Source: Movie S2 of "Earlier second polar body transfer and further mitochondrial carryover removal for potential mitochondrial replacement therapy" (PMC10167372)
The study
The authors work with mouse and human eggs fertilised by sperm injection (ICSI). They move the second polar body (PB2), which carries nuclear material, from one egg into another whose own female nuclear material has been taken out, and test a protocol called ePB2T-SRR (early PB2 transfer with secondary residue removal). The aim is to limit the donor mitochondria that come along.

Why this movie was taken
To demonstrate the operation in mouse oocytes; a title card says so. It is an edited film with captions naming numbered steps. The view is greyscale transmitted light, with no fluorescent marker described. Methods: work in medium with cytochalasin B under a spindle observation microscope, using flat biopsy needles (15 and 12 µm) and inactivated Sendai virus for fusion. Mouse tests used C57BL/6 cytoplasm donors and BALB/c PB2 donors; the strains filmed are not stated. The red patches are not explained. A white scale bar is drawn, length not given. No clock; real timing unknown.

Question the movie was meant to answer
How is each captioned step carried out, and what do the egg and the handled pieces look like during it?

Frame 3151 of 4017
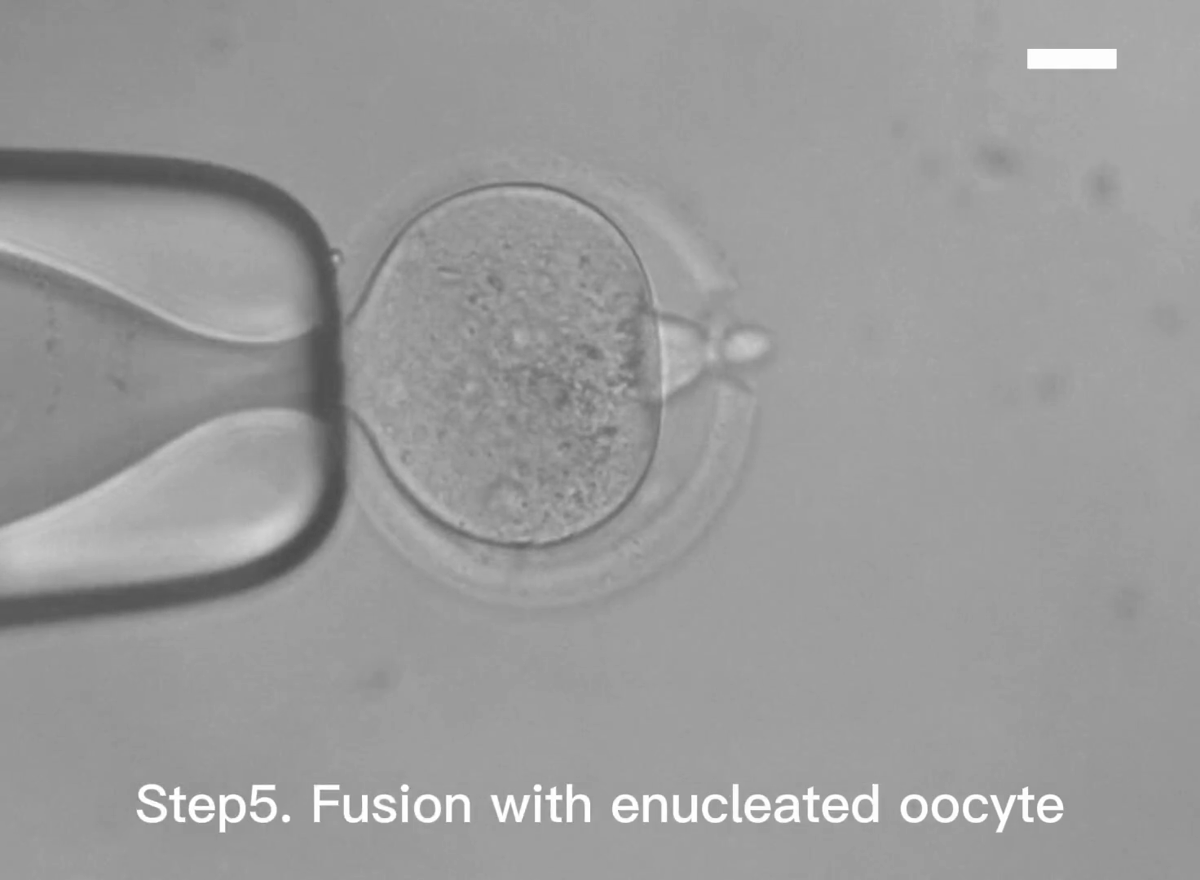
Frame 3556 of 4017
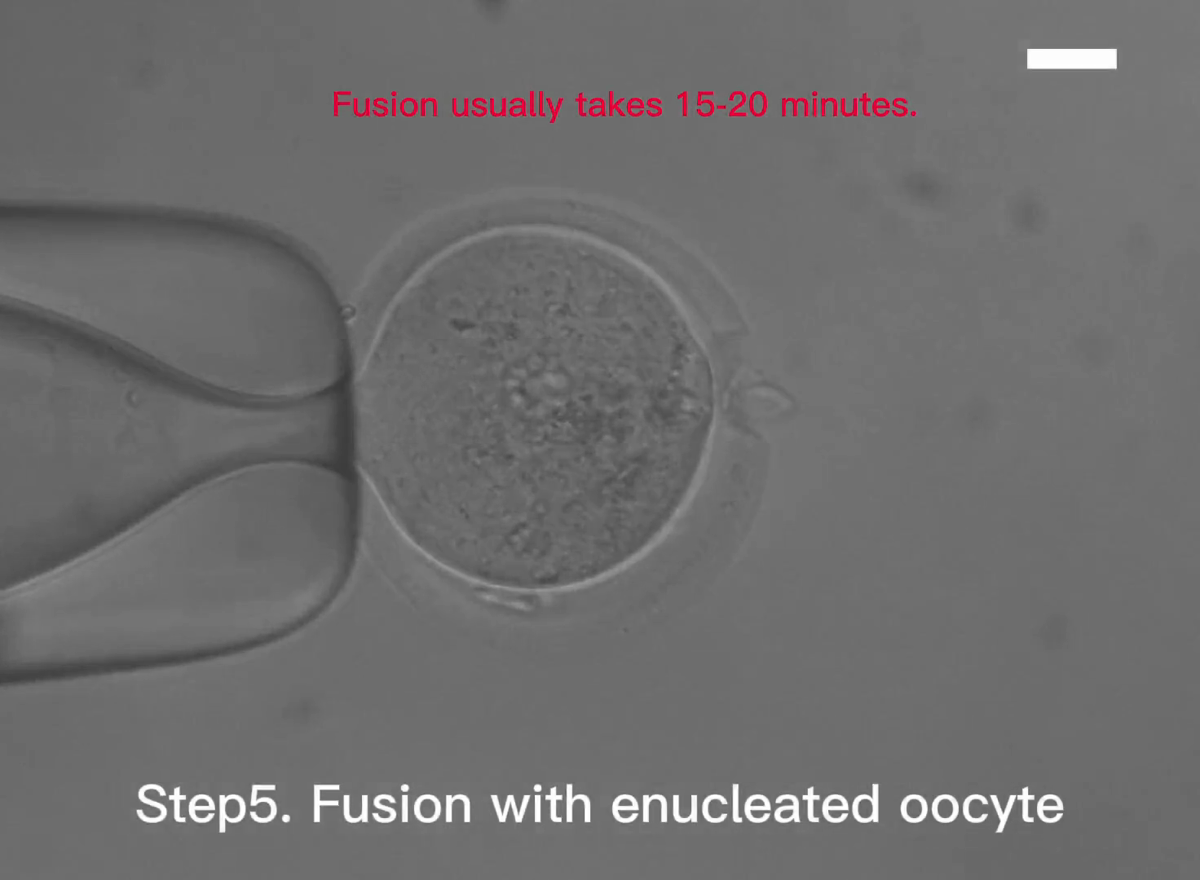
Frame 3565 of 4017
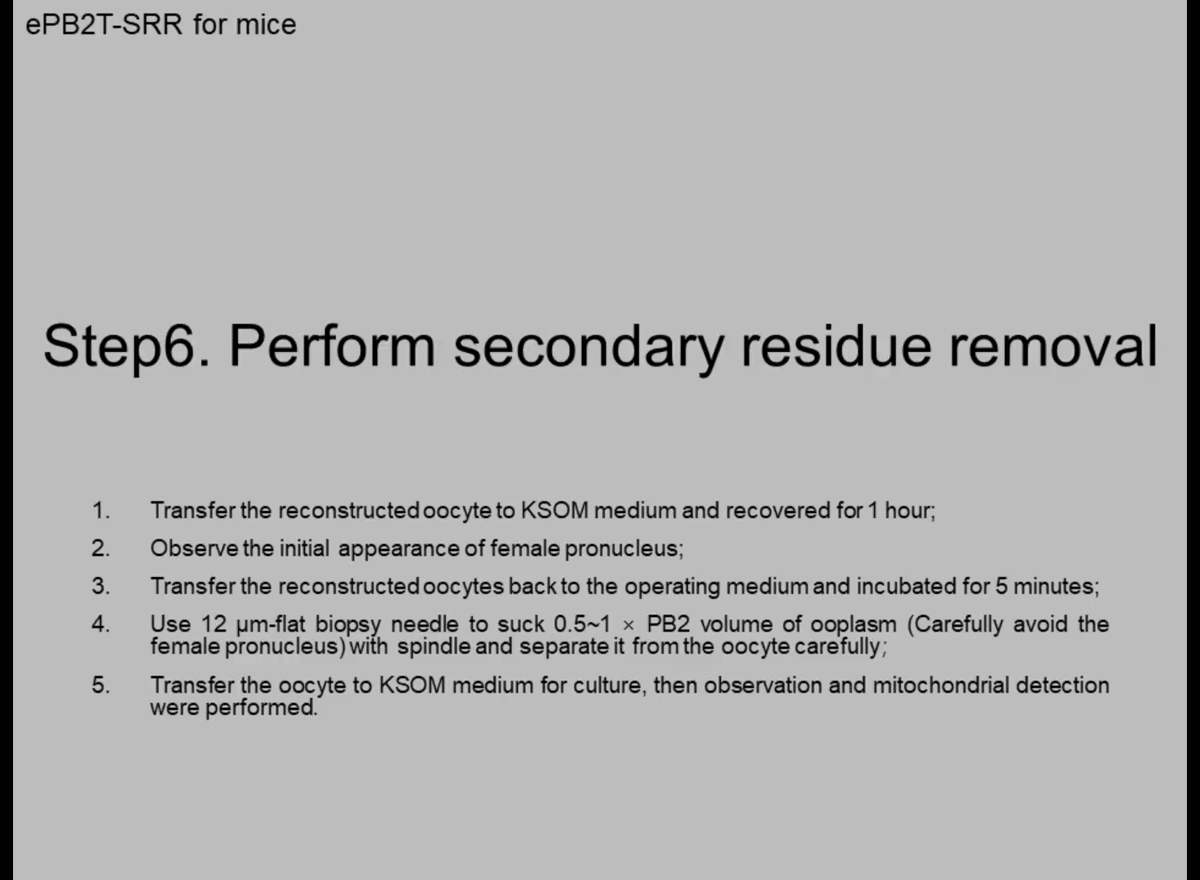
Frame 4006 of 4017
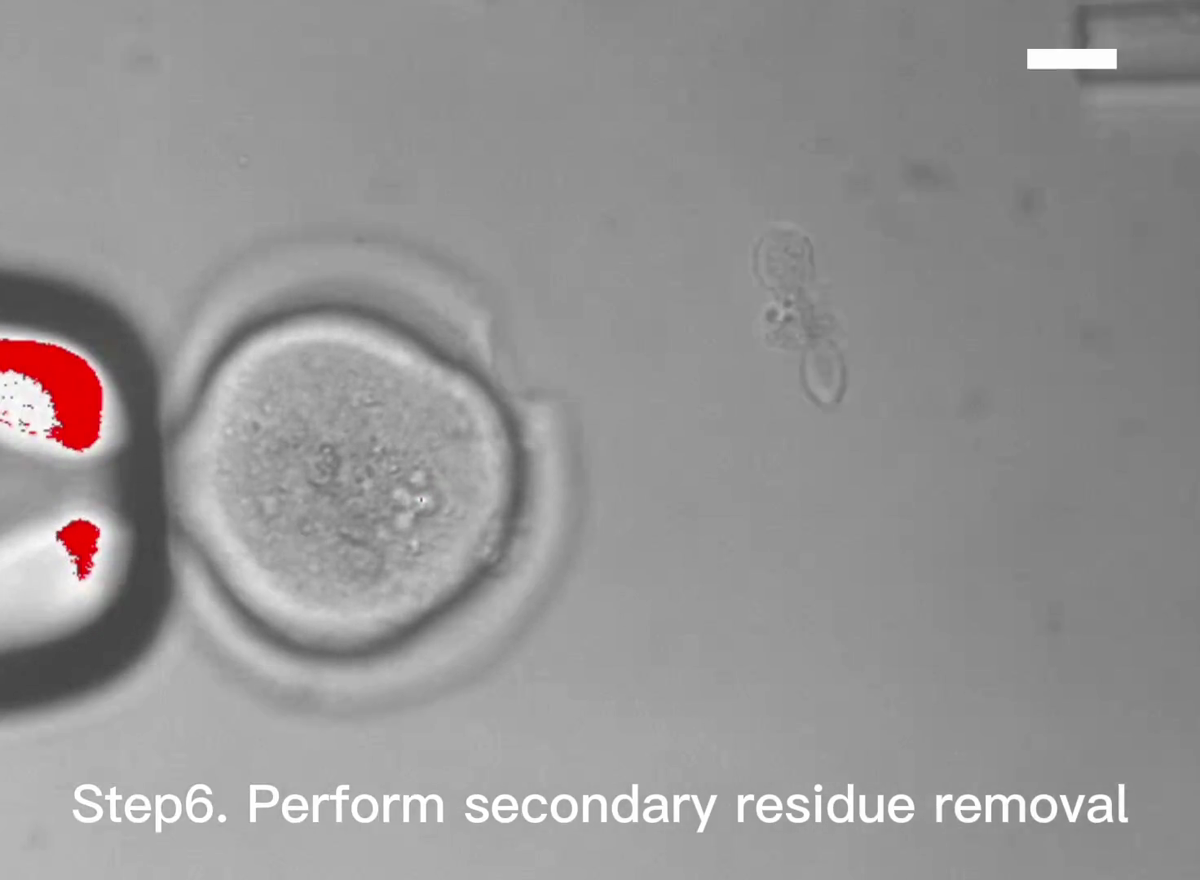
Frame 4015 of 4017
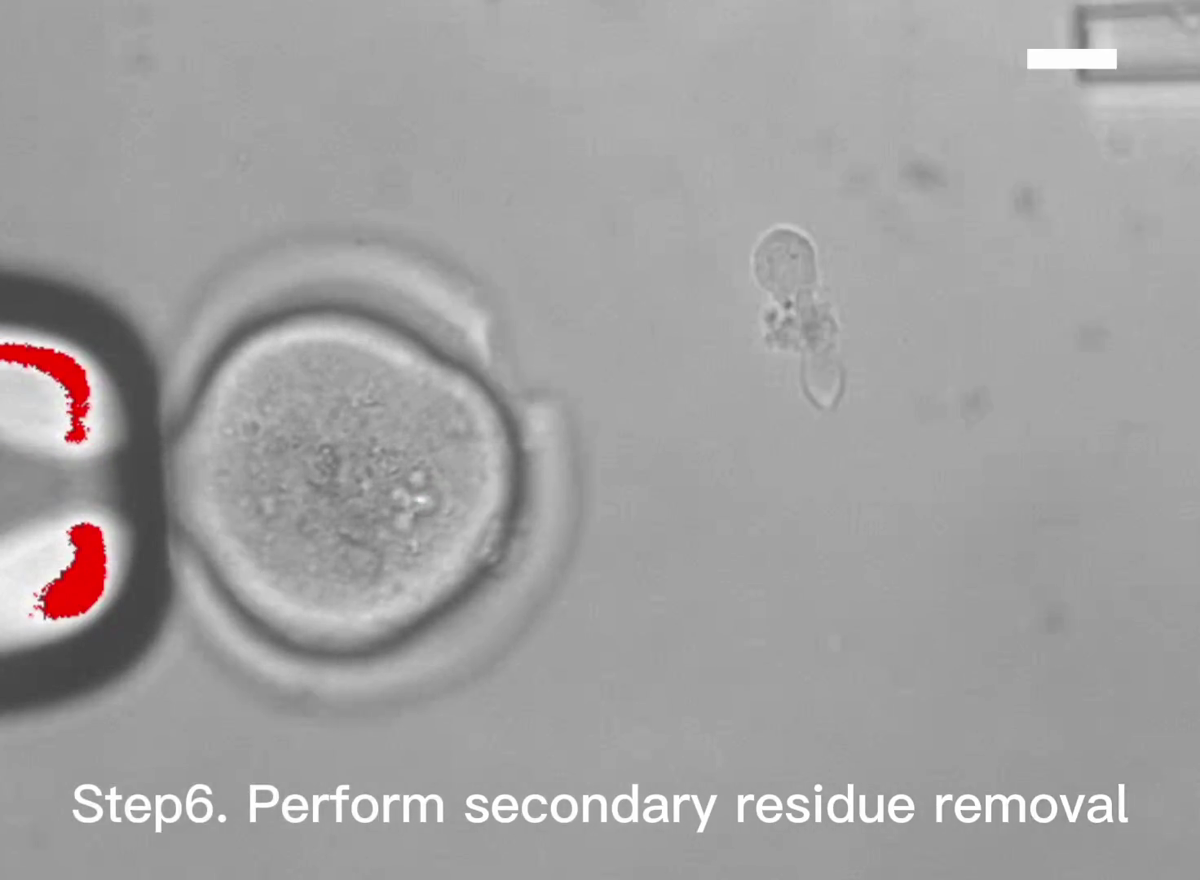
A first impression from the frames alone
Small lobe is not absorbed although the large lobe of the same cell sinks into the egg. Frames show the large lobe changing from a cone to a smooth egg margin by 3556. The small lobe keeps its narrow connection and is still outside at the captioned hour after fusion. If one continuous membrane encloses both lobes, fusion and egg surface tension should tend to absorb the whole cell. The junction already separates the lobes in free medium (from 2017), so the zona gap cannot be the only cause. Inference: a stable bundled midzone, a midbody-like plug or a sealed membrane neck acts as a barrier. It could work as a natural valve that limits donor cytoplasm entry.

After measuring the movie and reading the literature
Egg absorbs polar body but not spindle stub
In three of three filmed transfers (two mouse, one human) the main body of the transferred polar body sinks into the egg while a small stub beyond a pinched neck stays outside; the authors already describe this stub as the retained spindle and use it to mark where to cut.

What holds the stub outside was not tested, and these movies cannot test it. What is seen is simple. When the second polar body (PB2) is fused back into an egg, its main body is absorbed but a small lobe beyond a narrow neck is not, in 3 of 3 filmed transfers (two mouse, one human). In Movie S2 the large lobe is a cone in the zona opening until about frame 3431, shrinks by 3452, and by 3473-3557 the egg margin is smooth. The small lobe is still outside at 3620-3760, captioned one hour after fusion. Its tip does move in by 10-20 pixels, much less than the depth of the lost cone.

The first reader took the small lobe for part of the polar body cell. The earlier steps show its origin more exactly. PB2 is taken together with a piece of egg cytoplasm holding the female pre-pronucleus, joined by the spindle bridge. That piece is drawn out on a thread and shaken off at 1716-1793; the stub left behind appears at 1898 and is rounded, with a neck, by 2017. So it is the egg-side stub of the bridge.

In the human film PB2 sinks in while its stalk remains under the 1-2 h caption. In Movie S1 the PB2 nucleus and mitochondria enter while a lobe stays outside to 80 min. The zona gap is a poor explanation, being about twice as wide as the lobe. No movie offers a polar body without a stub as a control.

The source paper says this directly. It calls the lobe the spindle protrusion, states that it still protrudes after fusion, labels it in Figures 1A and 5A, and uses it to find the site for residue removal. Table S5 says the spindle will remain at the fusion site. The supplement pictures themselves could not be opened.

What is left is the "valve" idea. A midbody-like plug is plausible: in mouse first meiosis a midbody cap acts as a gate (PMC10654508). A resealed neck would look the same. In the one S1 egg, red mitochondrial signal in the outside lobe shows no steady fall (2.69 to 2.85 million display units, dipping to 2.37), but the display is compressed and could hide a loss. In the human Figure 5A the protrusion is only faintly red and most donor mitochondria are inside the egg. I therefore lower the valve reading to about one in four. A diffusible dye with photobleaching of one lobe would decide it.

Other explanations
1. Zona opening clamps the lobe: about 10%. Against: the opening is about twice the lobe width, the neck exists in free medium, and in S1 no zona is evident around the protrusion. Some assistance not excluded.
2. Membrane-sealed stub (abscission finished, or torn neck resealed) attached to the PB2, so fusion cannot include it: about 30%; these movies cannot separate it from a midbody plug. At removal the stub comes away joined to withdrawn egg material (3942-4012), which shows attachment only.
3. Absorption merely slow: about 10%. For: the S2 tip moves in 10-20 px. Against: no shortening of the stub, and it persists through the captioned hour (S2) and 80 min (S1).
4. Imaging or editing artefact: about 2%; seen in 3 of 3 movies.
5. Polar body cytoplasm pinched off by the needle rather than a bridge stub: about 5%; the sequence at 1716-1793 argues against it.

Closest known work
PMC10167372 (source, opened): the same phenomenon, named and used as the basis of the method. Nearest other paper opened: PMC10654508 (passages): in mouse oocytes a meiotic midbody cap acts as a gate keeping nascent translation products in the egg, and ablating it causes leakage; same idea of a plugged bridge, but first meiosis, proteins not mitochondria, no re-fusion. PMC7760350 (search abstract only): ascidian PB1 midbody remnant tethers polar bodies. Left as new: only the untested valve idea.

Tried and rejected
S2 tip tracking and kymograph: usable tip position, failed in blurred frames and changed with focus, so no volume curve is claimed. S1 red totals repeated at four thresholds: at threshold 20 the lobe and PB2 body merge in the first two time points, so those values are unusable; at 40-120 the lobe shows no steady decline, but the apparent outside share depends on threshold (0.56 to 0.69 at 40; 0.64 to 0.95 at 120) and is not used as evidence. Absolute sizes not given: the S2 bar has no stated length, and reading the S1 bar as 50 um (Fig 1A) makes the egg implausibly large (inference). Literature searches found no closer paper on a barrier during polar body re-fusion. Supplement pictures could not be displayed.

